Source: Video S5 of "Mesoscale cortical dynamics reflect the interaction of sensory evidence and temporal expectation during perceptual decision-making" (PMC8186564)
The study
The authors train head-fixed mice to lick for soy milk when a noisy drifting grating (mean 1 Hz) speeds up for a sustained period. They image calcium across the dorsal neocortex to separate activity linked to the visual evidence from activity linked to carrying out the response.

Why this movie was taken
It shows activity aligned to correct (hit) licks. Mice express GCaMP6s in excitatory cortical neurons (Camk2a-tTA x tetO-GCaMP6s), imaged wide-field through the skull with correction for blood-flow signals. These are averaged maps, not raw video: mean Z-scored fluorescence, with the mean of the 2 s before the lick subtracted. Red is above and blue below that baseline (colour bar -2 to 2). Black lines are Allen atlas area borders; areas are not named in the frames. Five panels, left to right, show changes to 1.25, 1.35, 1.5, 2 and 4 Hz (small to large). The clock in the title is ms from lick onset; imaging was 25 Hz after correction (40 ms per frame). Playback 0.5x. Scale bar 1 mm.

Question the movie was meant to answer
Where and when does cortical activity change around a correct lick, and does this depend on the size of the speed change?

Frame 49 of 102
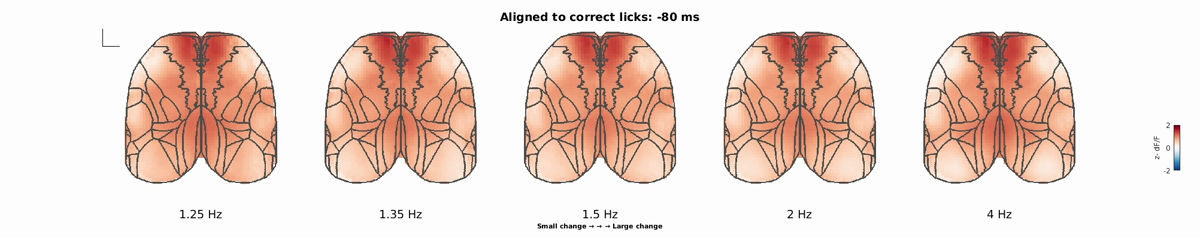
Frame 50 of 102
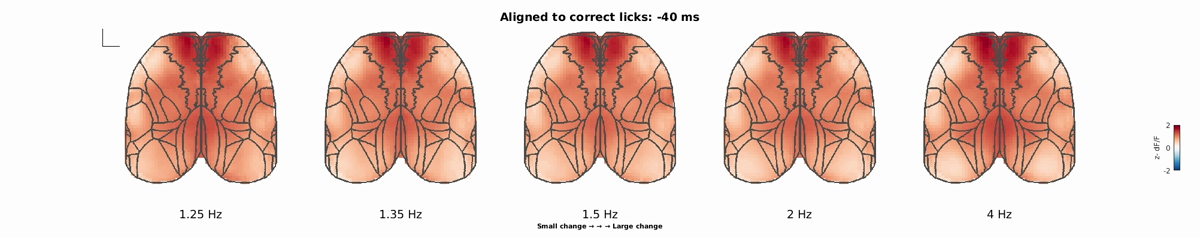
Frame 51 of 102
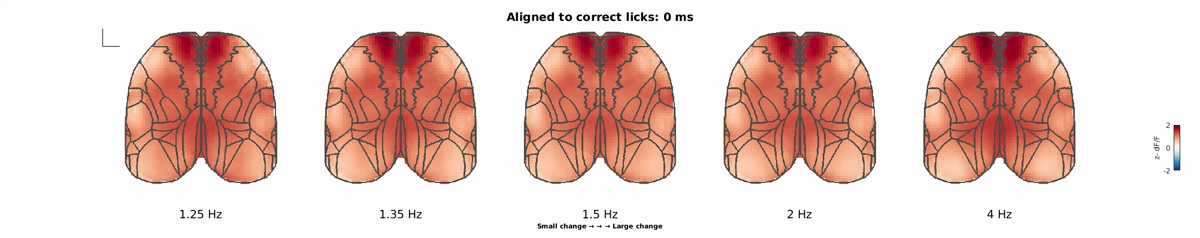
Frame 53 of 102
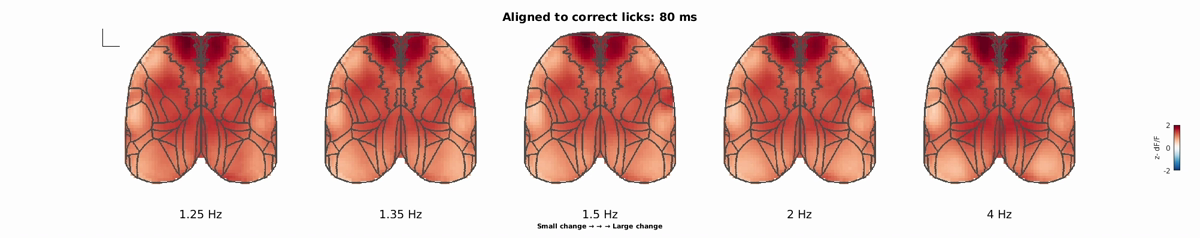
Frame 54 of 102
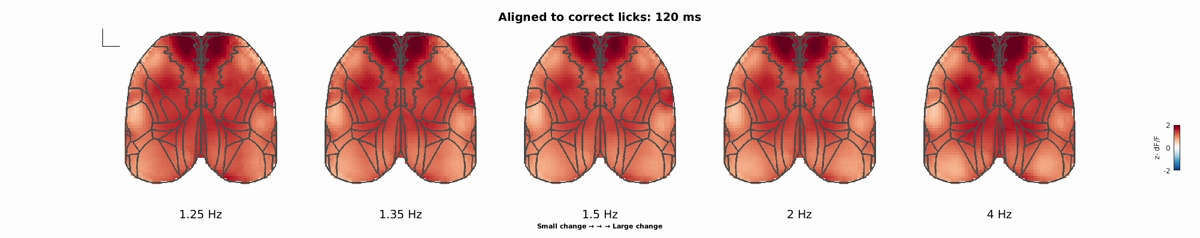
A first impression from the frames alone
One V1 patch shows the 4 Hz deficit around the lick and the late undershoot after weaker changes. Seen: the middle of V1 lags its surroundings at 4 Hz from about -80 ms and stays a distinct pale patch to about 1,000 ms. By 1,800-2,040 ms the V1 core is the part that dips slightly below zero after changes up to 2 Hz, while 4 Hz stays higher. Inference: both effects probably lie in the retinotopic zone viewing the grating, where pooled activity is set by stimulus speed and presence, on top of a general action-related rise. A fast grating would push this zone down relative to a slow one, and loss of the grating would push it down again. The behaviourally strongest evidence would then arrive as a reduction in pooled V1 activity, so frontal cortex would need a sign change or a selected subpopulation to read it. Adaptation, temporal-frequency tuning or eye movement are alternatives.

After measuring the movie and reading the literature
Fast gratings dim one V1 patch; undershoot broader
In group-average maps, a small spot of mouse primary visual cortex lags its surroundings when the grating speeds up, more for bigger changes, while the dip about two seconds after the lick is broader and lowest further to the side, so one shared spot is not shown.

The first reader saw a pale patch in the middle of V1 at 4 Hz around the lick and a late dip after weaker changes, and proposed one zone viewing the grating. The patch is real. That both effects share one zone is not shown, and the experiments that would decide it (retinotopy, single mice, separate offset and lick kernels, eye tracking, GFP control) cannot be run from group-mean maps.

Subtracting weak-change maps from the 4 Hz map leaves one compact spot in 2 of 2 hemispheres, about 0.55 mm in sigma and -0.42 to -0.47 z deep. It is graded across all 5 speeds in both hemispheres and begins 200-300 ms before the lick, earlier than stated. In 8 of 8 fits it lies within 0.1 mm of the spot where brief fast pulses lower V1 activity in the baseline, when mice withheld overt movement. Naive mice have a similar spot, and aligned to the change the 4 Hz core dips below zero before the general rise. The negative spot appears in 3 of 3 other movies able to test it, though the trained S6 map is broader and its left fit poor. So fast motion lowers pooled activity at this spot and the action-related rise covers it.

The late dip is shallow (-0.10 to 0.00 in the core after changes up to 2 Hz) and lowest more laterally in 10 of 10 panel-hemispheres. Moving the template hardly changes its fit. Against a clean separation, the late map still correlates with the pulse patch at 0.83-0.84 once a slope is removed, and the weakest-change minimum drifts toward the patch. I favour a broad aftermath, about 60%, with a shared zone about 35%. V1 undershoots after hits and early licks alike in the paper's traces; blood-flow residue is untested.

The paper already contains the main point. Its text reports V1's reduction at change onset and negative relation to speed, explained by V1's slow preference, and Fig 4H maps the patch, deepest at 4 Hz, with movement and licks modelled; Fig 5 maps it in baseline. Motor cortex rises for the same fast samples there too.

What I did not find stated is that local contrast diverges with speed until about 800 ms after the lick and then converges in both hemispheres. Grating offset would fit; in one example trial the grating stops about 1.1 s after the change, but its delay from the lick is unknown. The 2 Hz panel shows no step, and at 4 Hz the core holds roughly steady while its surround falls. This is a small lead within an explained result.

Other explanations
One shared zone produces both effects (first reader): about 35%. For: late map correlates with S7/S6 at 0.83-0.89 after removing a plane; minima of the weakest change migrate toward the patch; 1.25 and 1.35 Hz zones step down after about 850 ms. Against: lateral minima in 10 of 10, broad fits in 9 of 10, insensitivity to template shift.
Lick or movement as the whole cause of the 4 Hz patch: about 3%. Against: baseline pulses and naive mice; Fig 4H after modelling movement and licks.
Eye movement: about 5%, untested because eye position is not shown. Against: symmetry and the 0.15 s latency the paper reports.
Adaptation as a contributor: about 30%. S4 4 Hz amplitude deepens from -0.42/-0.49 at 560 ms to -0.71/-0.83 at 1,400 ms; indicator kinetics and the staggered licks confound it.
Blood-flow residue: about 3% for the early patch, about 25% for the late dip; no GFP control in what I read.
Baseline window and reaction time: about 40% as a contributor to the higher late 4 Hz map. Weaker changes have longer reaction times (Fig 1F), so more of the changed grating falls in the subtracted 2 s. It cannot by itself make a local spot matching S7.

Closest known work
Nearest, opened: PMC8186564 (the source). Same V1 patch, sign and deepest effect at 4 Hz (Figs 4H, 5A). Left as new: only the lick-aligned time course of local contrast and its convergence after about 800 ms.
PMC11499283 (passages opened): follow-up task with single units; VISp is among the earliest areas to respond to fast TF pulses, with brief responses. No wide-field patch or post-lick V1 contrast in the passages read.
PMC7477338 (abstract only): mouse V1 more responsive at lower TF than dLGN, anaesthetised; agrees in direction.
PMC9170684 (abstract only): mouse visual areas differ in fast and slow preference.
PMC8655498 (abstract only): V1 responds strongly when drifting gratings stop unexpectedly; relevant to an offset response.

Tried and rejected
Raw minima were confounded by V1's lateral-to-medial gradient, so difference maps and Gaussian plus plane fits were added. A fixed Gaussian cannot tell a patch from a broad dome; template shifts were added, and non-zero late amplitudes of -0.17 to -0.43 in a check should not be read as proof of a patch. S3 onset maps failed as a retinotopic reference: unstable fits and a pale centre in the trained map. The S6 trained fit was poorly constrained on the left. S4 after about 1.6 s is noisy and not relied on; its very small left baseline SD (0.002) makes its 80 ms onset unreliable, the right giving 200 ms. Saturation, duplicate frames and panel misalignment do not explain the early patch.

